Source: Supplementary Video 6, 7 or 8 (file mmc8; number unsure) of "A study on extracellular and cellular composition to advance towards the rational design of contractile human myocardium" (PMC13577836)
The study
The authors build human cardiac tissues by casting cardiomyocytes and cardiac fibroblasts, both derived from human induced pluripotent stem cells (line ESi007-A), in a hydrogel (fibrin or GelMA) on a melt-electrowritten polycaprolactone scaffold with hexagonal pores. They test how the hydrogel and the cell mix affect the tissue.

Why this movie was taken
It belongs to a set comparing fibrin tissues seeded with 0, 5, 10 or 20% fibroblasts, filmed 2 weeks after they were made. By file order this one is probably 5%, but could be 10 or 20%; no label in the frames confirms it. Single panel, apparently plain transmitted light, with no fluorescent marker mentioned. The hexagonal mesh is the scaffold, printed in 20 layers (about 200 µm thick) and cut as an 8 mm disc before seeding. No stimulation is mentioned. No clock or scale bar is shown; frame interval unknown.

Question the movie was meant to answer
What, if any, spontaneous movement does a tissue of this cell mix show, and does the scaffold change shape?

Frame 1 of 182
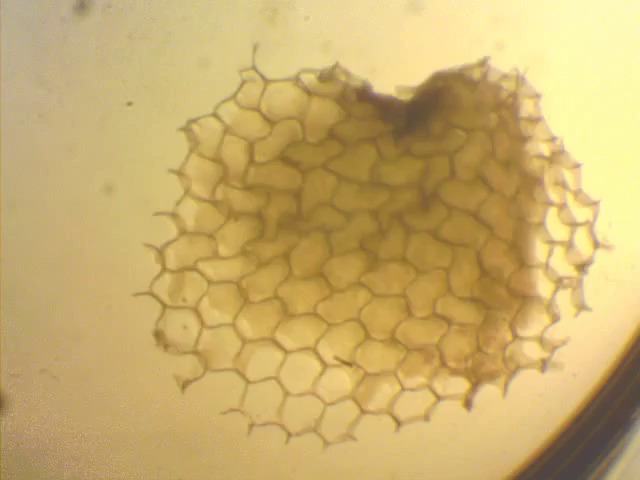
This is a small engineered human heart muscle: iPSC-derived cardiomyocytes, probably mixed with a minority of cardiac fibroblasts, in fibrin cast on a flexible polycaprolactone mesh. Cardiomyocytes in such tissues usually beat unprompted: a spontaneous depolarisation lets calcium in, the sarcoplasmic reticulum releases more, and myosin pulls on actin. Gap junctions can spread the excitation so that the cells shorten together. Fibroblasts, and cardiomyocytes to a lesser extent, also pull on and remodel the fibrin over days, a slow compaction separate from the beat. With no stimulation mentioned, the movie asks whether this cell mix beats by itself and hard enough to bend its scaffold.

After two weeks the tissue has probably already compacted and deformed the mesh. Pores are flattened and skewed where the tissue is dense and absorbs most light, while thinly filled pores along the margin opposite the notch stay close to regular hexagons. The tissue has a sharp border along one flank, leaving nearly bare mesh outside it, and the disc is drawn in at a dark notch where tissue has probably thickened or folded. Handling or uneven casting could contribute. One frame cannot separate this standing deformation from active contraction, so beating remains to be shown.

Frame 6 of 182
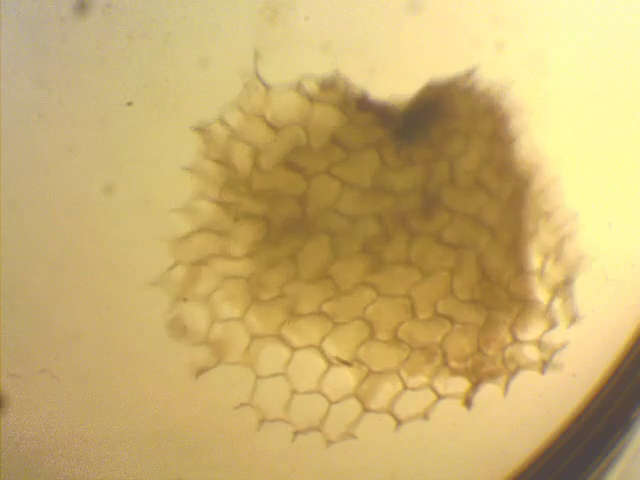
The tissue contracts as a whole, and hard enough to deform its scaffold. It is still through frame 3; at frame 4 the bare rim beyond the sharp border steps inward and its struts smear, while the thinner flank has only just started to move. By frame 6 both flanks have pulled toward the centre, the disc is narrower by roughly a tenth, and the pores between them crowd together. Debris and the dish wall stay put, so the tissue itself moved. The lower margin by the dish wall barely shifts, perhaps because it rests on or sticks to the dish, or because little muscle lies there.

So abrupt and widespread a shortening fits cardiomyocytes firing nearly together, probably electrically coupled, with the fibrin passing their force to the polycaprolactone struts. Fibroblast compaction would be far too slow. The rim's early start could mean earlier excitation nearby or simply a freer edge. The flank struts also blur, either from fast motion or because the edges curl out of focus; curling would make part of the narrowing foreshortening. Whether this is a beat depends on the disc springing back and repeating, which is not yet seen.

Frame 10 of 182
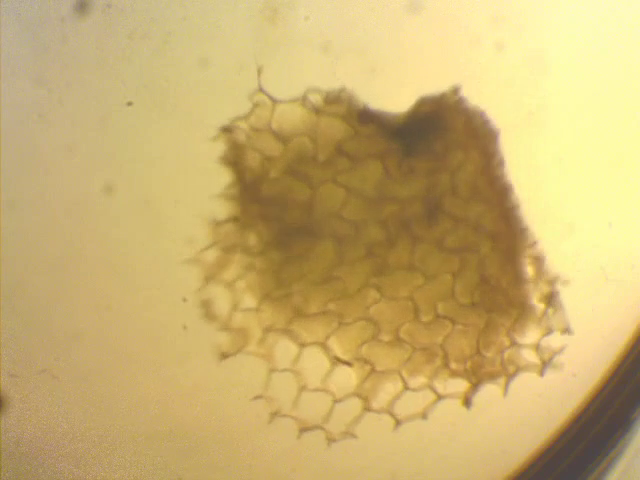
The cardiomyocytes are still shortening. The contraction continues in the same direction but slows, with no relaxation yet, so the pull lasts several frames rather than finishing in the first quick narrowing. The disc loses roughly another tenth of its width, and its notched margin is drawn toward the anchored lower edge, so force now acts along both axes. Specks beside the thinner flank stay put while the tissue withdraws past them.

Both flanks also seem to roll. The thinner flank has gained a dense band where pores overlap, and much of the bare mesh outside the opposite flank has disappeared at the tissue border. Muscle concentrated on one face of the scaffold would probably bend it this way, so foreshortening accounts for part of the narrowing. The nearly empty hexagons beside the thinner flank skew inward, suggesting that the struts transmit pull from muscle elsewhere.

The flank edges sharpen as motion slows, so earlier blur was probably partly motion. The tissue may be nearing peak shortening.

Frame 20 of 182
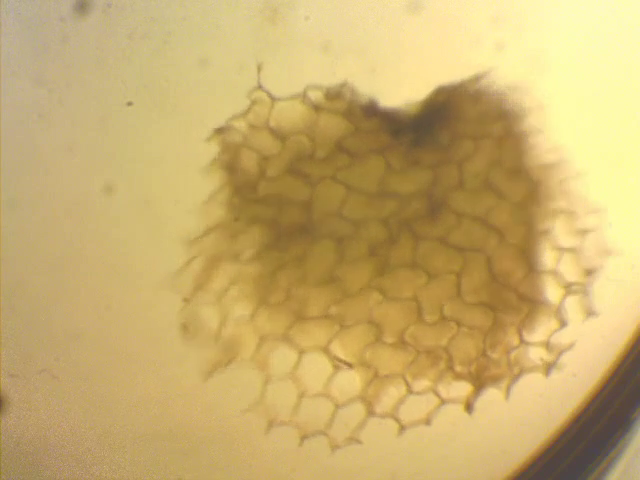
The cardiomyocytes reach peak shortening and then relax. Frames 11 to 15 only repeat frame 10, so the stillness there is not evidence of a long hold. The next distinct image, at frame 16, shows the thinner flank drawn in by another 1–2% of the disc's width, so the earlier note caught it just short of its peak, when myosin force nearly balances the elastic resistance of the bent polycaprolactone and fibrin. From frame 18 the flanks swing outward, and within about three frames the disc regains roughly 15% of its width. The sharp-bordered flank visibly moves first, though a small lag need not mean that its cells relax first.

The bare mesh outside that border reappears and the overlapping pores separate, supporting the idea that contraction had rolled the flanks. Relaxation probably follows calcium returning to the sarcoplasmic reticulum and leaving the cells, which frees the strained scaffold to recoil. Such reversal argues against fibroblast compaction and strongly supports a beat, although repetition is still unseen. The notch persists, so it probably belongs to the standing deformation. Both flanks remain blurred, so recoil is probably still under way.

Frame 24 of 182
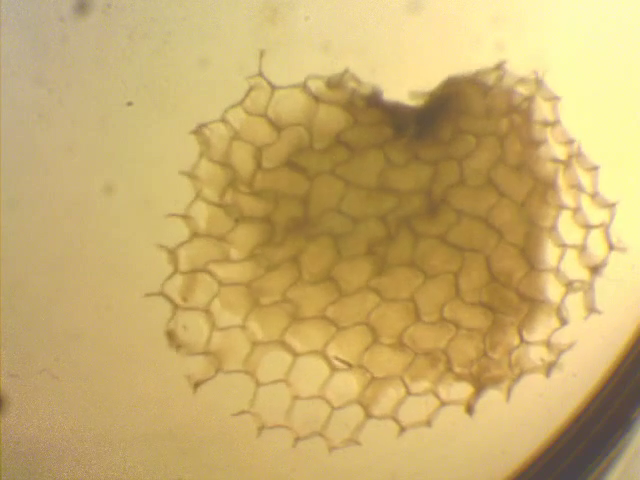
The cardiomyocytes finish most of their relaxation, and the scaffold springs back open. The disc regains about another tenth of its width, mostly in one step around frame 22, then creeps outward more slowly. The notched margin also moves away from the anchored edge, so tension falls along both axes. The lack of motion just before that step is probably a repeated video frame, since even the motion blur is unchanged, rather than a pause in relaxation.

This fast-then-slow recoil fits myosin releasing actin as calcium falls, with the bent polycaprolactone supplying the restoring force; fluid drag and viscous fibrin probably slow the end. The overlapping pores on the thinner flank open into distinct hexagons and bare mesh reappears along the whole opposite flank, so the dense bands there were largely rolled scaffold.

The notch and skewed central pores persist through relaxation, supporting lasting compaction. The disc is probably near its resting width, completing one contraction cycle; repetition is still unseen.

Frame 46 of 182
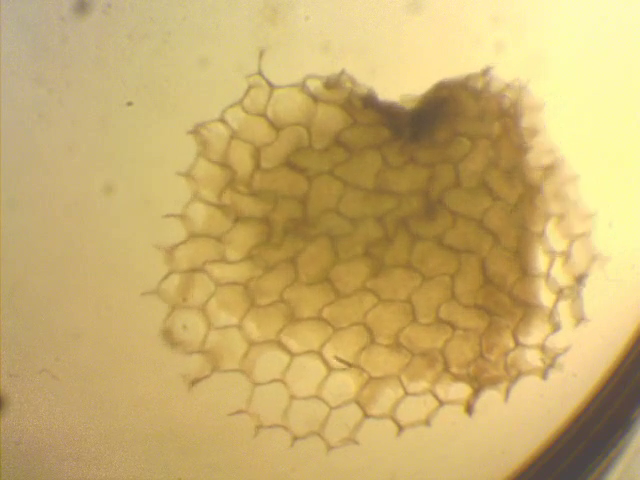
The cardiomyocytes rest and then fire again: a second contraction is beginning, about 40 frames after the first. This supplies the missing repetition, so the tissue does beat. Until about frame 42 the disc stays close to its resting width, apart from a slight drift toward the thinner flank. During this pause, calcium is probably low and pacemaker-like cells, common among iPSC-derived cardiomyocytes, may be drifting back toward threshold.

By frame 46 the sharp-bordered flank pulls inward by a few percent of the disc's width, and its bare struts smear with speed, while the opposite flank has barely moved. The first beat began the same way, with this rim moving visibly before the rest. Excitation may start on this side, but the nearly bare rim could also simply swing more easily, magnifying a contraction that began everywhere at once. In the first beat both flanks were clearly moving by the next distinct image, so any conduction delay is short. With the frame interval unknown, the beat rate cannot be given.

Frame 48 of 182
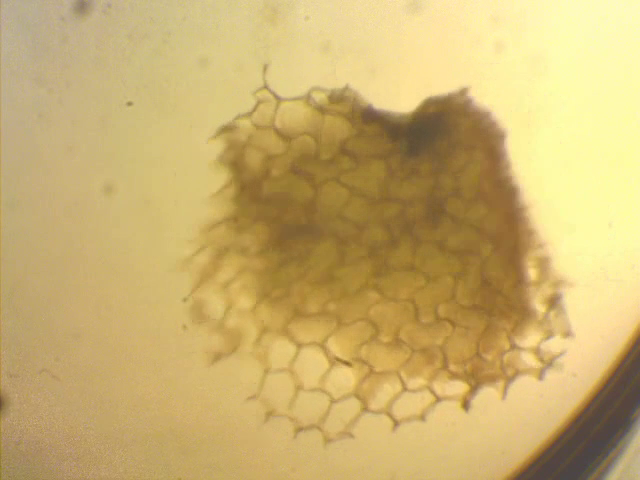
The second contraction now engages the whole tissue: cardiomyocytes on both sides shorten together, and the disc loses about 15% of its width in one visible step, because frame 47 only repeats frame 46. The thinner flank, nearly still at onset, has travelled at least as far as the sharp-bordered one, so any lag between them is within about one distinct image. That fits fast spread through electrically coupled cells, though it cannot show where excitation began.

The scaffold deforms much as in the first beat. Pores on the thinner flank overlap into a dense band, bare mesh beyond the upper part of the opposite border folds out of view, and the notched margin moves toward the nearly fixed edge by the dish wall. Specks beneath the thinner flank stay put as the tissue withdraws past them. This repeated pattern suggests that muscle distribution, mesh stiffness and anchorage set the shape of each beat. The thinner flank still smears, so shortening is probably unfinished there.

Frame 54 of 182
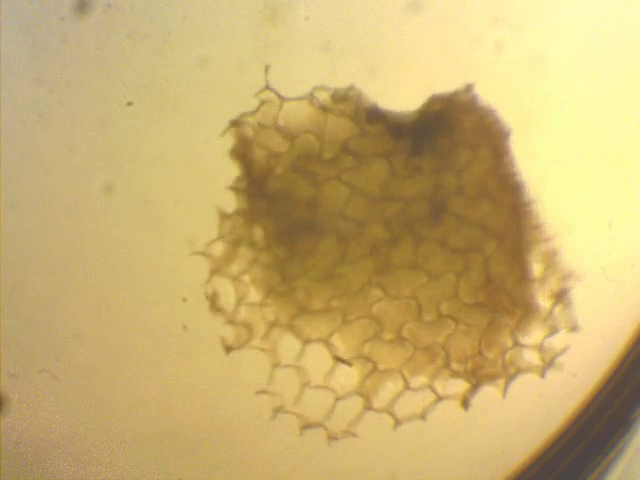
The cardiomyocytes complete their second shortening, pass through its peak and begin to relax, first visibly at the sharp-bordered flank. Up to about frame 50, the thinner flank draws in a further few percent of the disc's width and its smeared struts sharpen, confirming that shortening was unfinished there. The nearly empty hexagons below it are dragged inward, again suggesting that struts carry force from muscle elsewhere. The disc's width then stays level to frame 52, but not because the tissue is still: the thinner flank is drawn in by nearly another 1% while the sharp border already eases out by about as much. Myosin force and scaffold recoil therefore probably balance over the whole disc only while one side still shortens and the other yields.

By frame 54 the sharp-bordered flank moves outward by roughly another 2% of the disc's width and its folded bare struts smear back into view, while the thinner flank remains largely drawn in. This flank also led at this beat's onset and in the first relaxation, so the asymmetry is reproducible. It could reflect earlier activation there or simply a freer rim. Repeated video frames make durations unreliable.

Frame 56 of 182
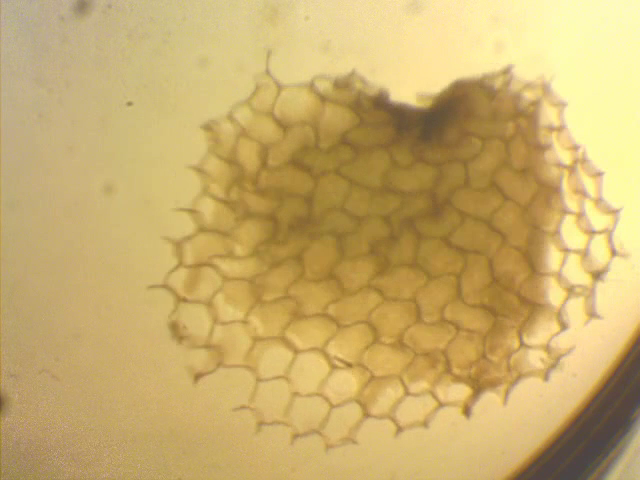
The cardiomyocytes let go of the second contraction, and the scaffold recoils on both sides. After frame 55, which only repeats frame 54, the disc regains roughly 20% of its open width in one visible step. The thinner flank, which had lagged, now swings out about as far as the sharp-bordered one, so the lag lasts no more than about one distinct image. The notched margin also lifts away from the nearly fixed lower edge, so tension drops along both axes.

The overlapping pores on the thinner flank separate into distinct hexagons, and a full strip of bare mesh unfolds beyond the opposite border, as after the first beat. The polycaprolactone therefore behaves elastically over two beats. Struts are fairly sharp again, so most of the fast recoil is probably over, with perhaps a slow creep left. It looks more abrupt than the first relaxation, but repeated frames may hide intermediate positions, so faster calcium removal cannot be inferred.

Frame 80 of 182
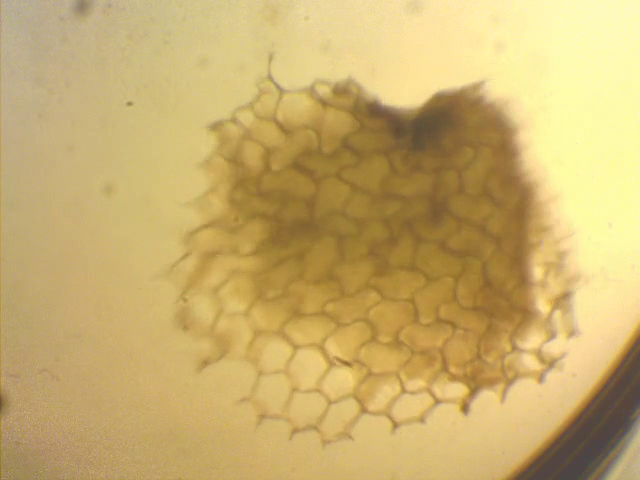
The cardiomyocytes rest and then fire a third time, so the tissue is beating repeatedly. Through about frame 72 the disc keeps its open width and only drifts a couple of percent toward the thinner flank, as it did in the earlier pause; slow viscous settling or fluid motion probably explains this.

By frame 76 the bare struts beyond the sharp border smear inward, while the thinner flank blurs but has scarcely moved. Blur on both sides suggests that both were already being pulled, favouring a freer rim over a one-sided start, though not excluding one. By frame 80 both flanks have drawn in, the disc is roughly a tenth narrower, and bare mesh along the upper sharp border is again folded from view. Narrowing is less than in earlier peaks and struts still smear, so shortening is probably unfinished.

Onsets fall about 40, then 30 frames apart. Pacing may be irregular, but repeated frames make that unreliable.

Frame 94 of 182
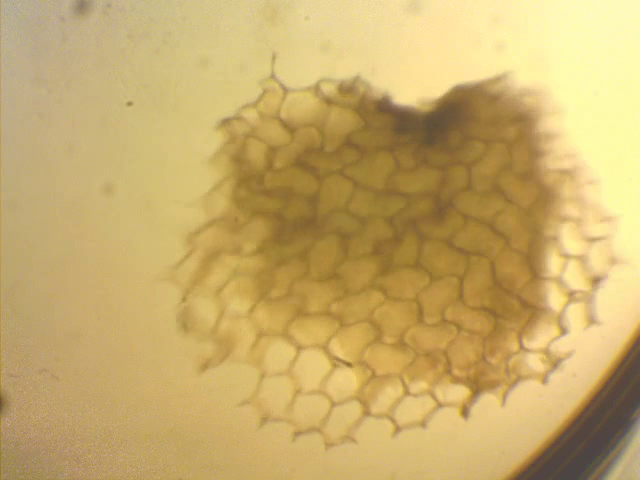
The cardiomyocytes finish their third shortening and begin to relax, so this beat follows the same course as the first two. The sharp-bordered flank is nearly fully drawn in by frame 82, with most of its bare mesh folded from view. The thinner flank keeps moving inward until frame 86, when the disc is roughly a tenth narrower than at frame 80 and nearly a quarter narrower than at rest. Frames 87 to 89 only repeat that image, so the movie does not show how long the muscle stays at its peak.

At frame 90 both flanks are already moving outward, the sharp-bordered one farther. By frame 94 its bare hexagons have largely unfolded, while the thinner flank is still partly drawn in; smeared struts on both sides show that recoil is unfinished. That flank therefore leads again in both directions, although blur on both sides at the start favours a freer rim over earlier relaxation of its cells. The fold reopens a third time, with no sign so far that the mesh is yielding or the muscle tiring.

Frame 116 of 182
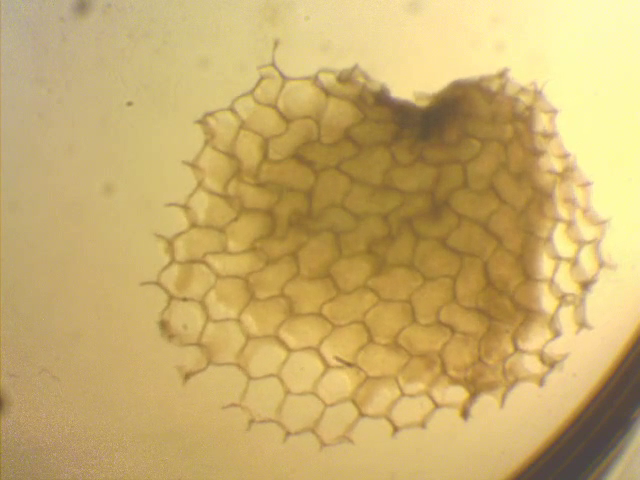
The cardiomyocytes complete their third relaxation, rest, and probably begin a fourth contraction. By frame 98 the recoil that was under way is over: the thinner flank, which was trailing, has swung out to a fan of distinct hexagons. The bare mesh beyond the sharp border is fully unfolded, and the notched margin has lifted away from the lower edge. The tissue then stays open and sharp through frame 112, with only the slight drift toward the thinner flank seen in earlier pauses. Because the mesh reaches nearly the same resting shape again, its restoring force looks undiminished.

At frame 116 the bare rim beyond the sharp border steps inward by about 1% of the disc's width, and its struts soften. The thinner flank's outward drift has stopped and it may just have started inward, so this is more than drift and resembles a weaker form of the second beat's onset, probably caught earlier. If it is a beat, onsets are about 40, 30 and 40 frames apart, consistent with continuing self-paced firing whose regularity cannot be judged from these repeated frames.

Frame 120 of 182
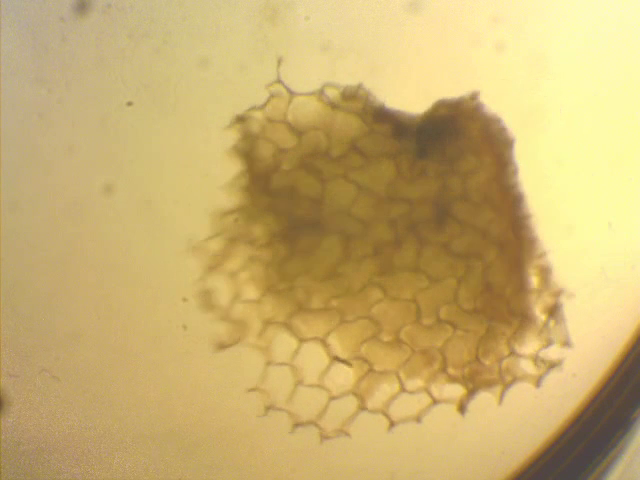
The cardiomyocytes fire a fourth time: the small inward step of the bare rim was the start of a beat, and the whole tissue is now shortening. Frames 117 to 119 only repeat frame 116, so the disc loses more than a fifth of its width in one visible step, whose true duration the recording hides. The thinner flank, still at onset, has drawn in about as far as the other, again fitting fast spread through coupled cells, although a freer rim could still explain the apparent head start.

The scaffold takes its familiar contracted shape. Bare mesh folds from view along most of the sharp border, pores on the thinner flank stack into a dense band, and the notched margin dips toward the nearly fixed lower edge. The thinner flank still smears while the upper sharp border is clearer, so shortening probably continues mainly on the thinner side. The muscle shows no obvious loss of strength by the fourth beat.

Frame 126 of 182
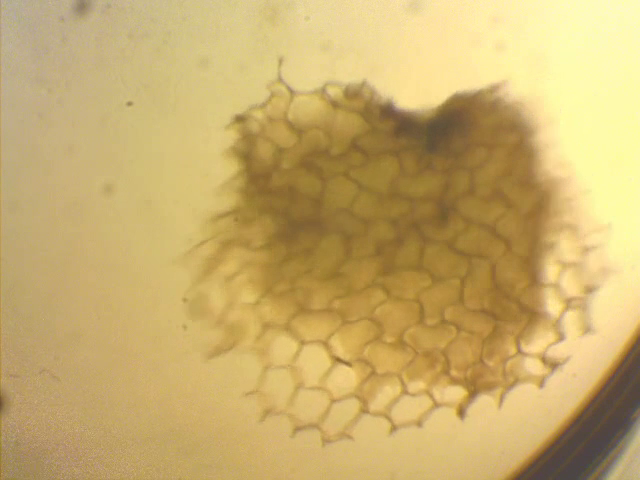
The cardiomyocytes finish their fourth shortening and relax, with both flanks recoiling by the end of the interval. Up to frame 122 the thinner flank draws in by a further few percent of the disc's width and its struts sharpen, confirming that shortening was unfinished there. The sharp-bordered flank is meanwhile already shifting slightly outward, perhaps because the thinner side drags the tissue body across.

By frame 124 bare struts begin to reappear beyond the sharp border while the thinner flank stays drawn in. Frame 125 repeats that image. At frame 126 the disc regains roughly a tenth of its width, both flanks smear, and the notched margin lifts. Release is therefore fast and nearly tissue-wide, as expected when calcium falls in coupled cells, but unfinished. Pores within the dense muscle beside the border also widen, so this is more than a swinging bare rim, although unrolling may contribute. The sharp-bordered flank leads relaxation a fourth time, still consistent with a freer rim.

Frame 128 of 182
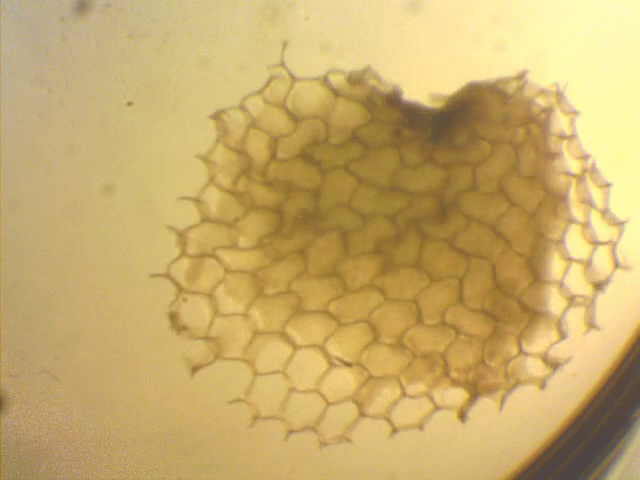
The cardiomyocytes complete the fast part of their fourth relaxation, and the strained polycaprolactone opens the disc almost to its resting shape. Frame 127 only repeats frame 126, so the recoil appears as a single step: both flanks swing out, the disc regains roughly a tenth or more of its width, and the struts sharpen. The thinner flank, trailing before, catches up as its dense band separates into distinct pores, and the nearly empty hexagons below it slide back outward. This fits calcium having fallen enough across the tissue for most cross-bridges to let go.

The muscle border itself shifts only a few percent of the disc's width, while the bare rim beyond it sweeps out farther. That supports unrolling as a large part of the widening on this side, and a freer rim as the reason it seems to lead. Rim pores near the notch still look narrow, so some unrolling or slow creep may remain. The mesh again recovers elastically, while the notch persists.

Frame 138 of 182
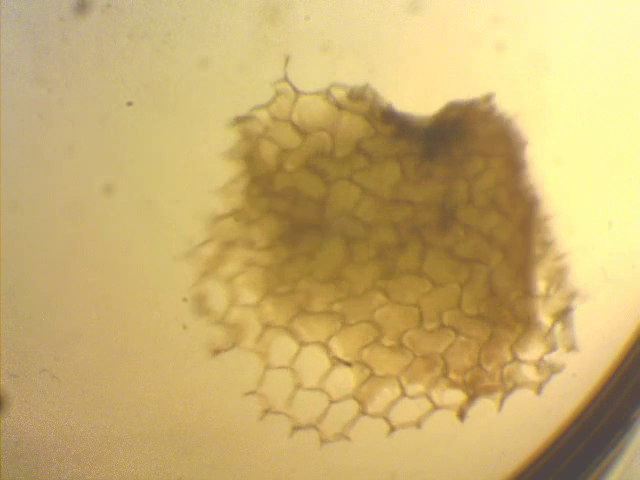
The cardiomyocytes rest only briefly, then fire a fifth time. The disc stays open through frame 135, with just the usual slight drift. At frame 136 the bare rim beside the notch smears inward while its lower hexagons remain distinct and the muscle border scarcely moves, so the rim curls before the border visibly follows. This could be a freer rim amplifying a small early pull, or contraction starting nearby.

By frame 138 the disc is nearly a fifth narrower: the upper rim is folded from view, pores on the thinner flank stack, and the notched margin dips. Smeared struts on both flanks suggest that shortening is unfinished.

This onset comes only about 20 frames after the fourth, against 30–40 before. That favours irregular pacing, perhaps an early beat or competing pacemaker cells, though uneven recording could distort it. The narrowing already resembles earlier beats, so the shorter rest has not obviously weakened contraction.

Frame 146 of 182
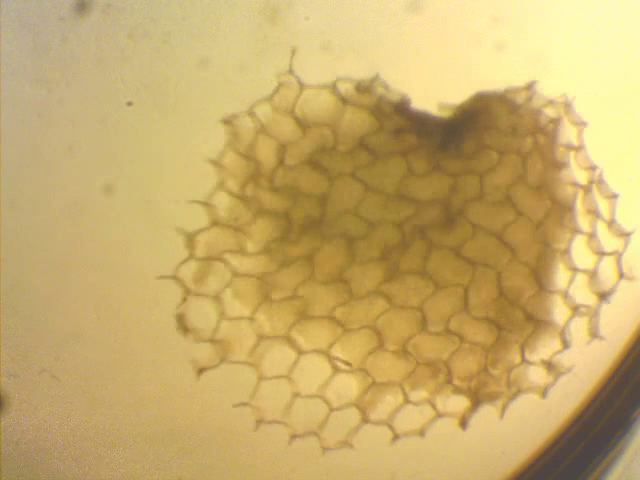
The cardiomyocytes complete their fifth shortening and then relax almost fully. By frame 141 the thinner flank has drawn in several percent further, its struts have sharpened and nearly all the upper bare rim is folded away. The total narrowing is roughly a fifth of the open width, similar to earlier beats. Calcium stores had therefore probably refilled enough despite the shorter rest.

At frame 142 the rim beyond the sharp border begins to smear outward while the thinner flank stays drawn in, so this side leads relaxation a fifth time. By frame 145 both flanks smear, and at frame 146 the disc has widened by at least another tenth, with sharp struts. Pores within the dense muscle also broaden and become distinct, so lengthening or flattening of the muscle layer itself accompanies the rim's unrolling. As calcium falls and cross-bridges detach, the bent polycaprolactone probably pulls the tissue open. The notch persists, and the disc returns almost to its usual resting shape.

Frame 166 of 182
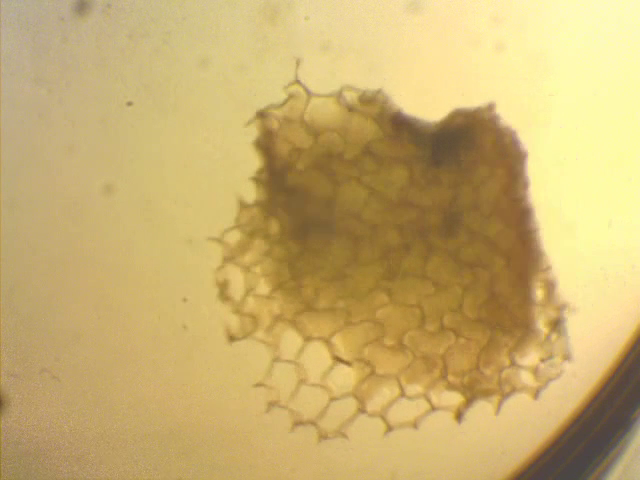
The cardiomyocytes rest, then fire a sixth time, and shortening is already well advanced. The disc stays open through about frame 160, with only its usual drift of a couple of percent toward the thinner flank. At frame 162 the upper bare rim beside the notch steps inward by 1–2% of the disc's width, leading once more, and by frame 164 both flanks smear inward. By frame 166 the disc is narrower by roughly a quarter, at least as much as in earlier beats. The bare rim beyond the sharp border is folded away except near the dish wall, and pores on the upper thinner flank collapse into a dense band. Most struts are fairly sharp, so the beat is probably near its peak.

This onset follows the fifth by about 26 frames, longer than the previous gap of about 20 but shorter than the 30–40 before it. The fifth may have been an isolated early beat, or firing may have quickened, although uneven recording remains possible. The undiminished narrowing suggests that calcium handling and scaffold elasticity still hold up. The lower margin also lifts by about 2%, so it is restrained rather than firmly fixed.

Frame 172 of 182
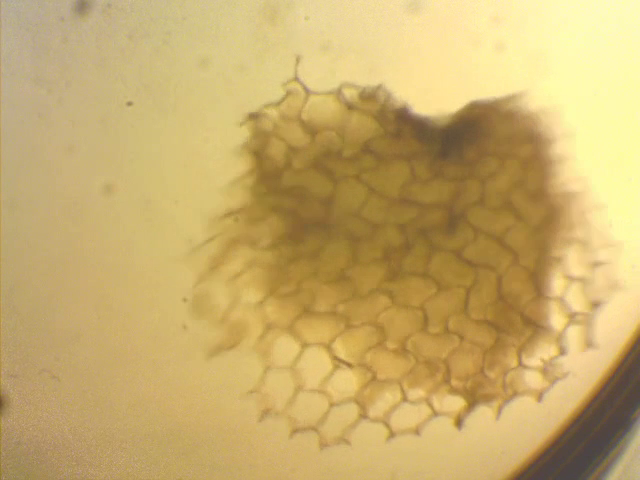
The cardiomyocytes hold their sixth contraction close to its peak, then relax across the whole tissue. The disc barely changes until frame 171, apart from the sharp-bordered flank easing outward by about 1% of the disc's width around frame 168. This confirms that shortening was essentially complete at frame 166. The early easing may mark the first loss of force, though frames 168 to 171 look like one repeated image, so the hold's true length is uncertain.

At frame 172 both flanks swing out together and the disc regains about 15% of its open width. Their smeared struts show that recoil is unfinished. Pores inside the dense muscle widen and become distinct, so the muscle layer itself is lengthening or flattening as the rim unrolls. Calcium is probably falling throughout the coupled cells, letting the strained polycaprolactone pull the tissue open. The lower margin also settles back by about 2%, so its lift was part of the beat rather than lasting displacement.

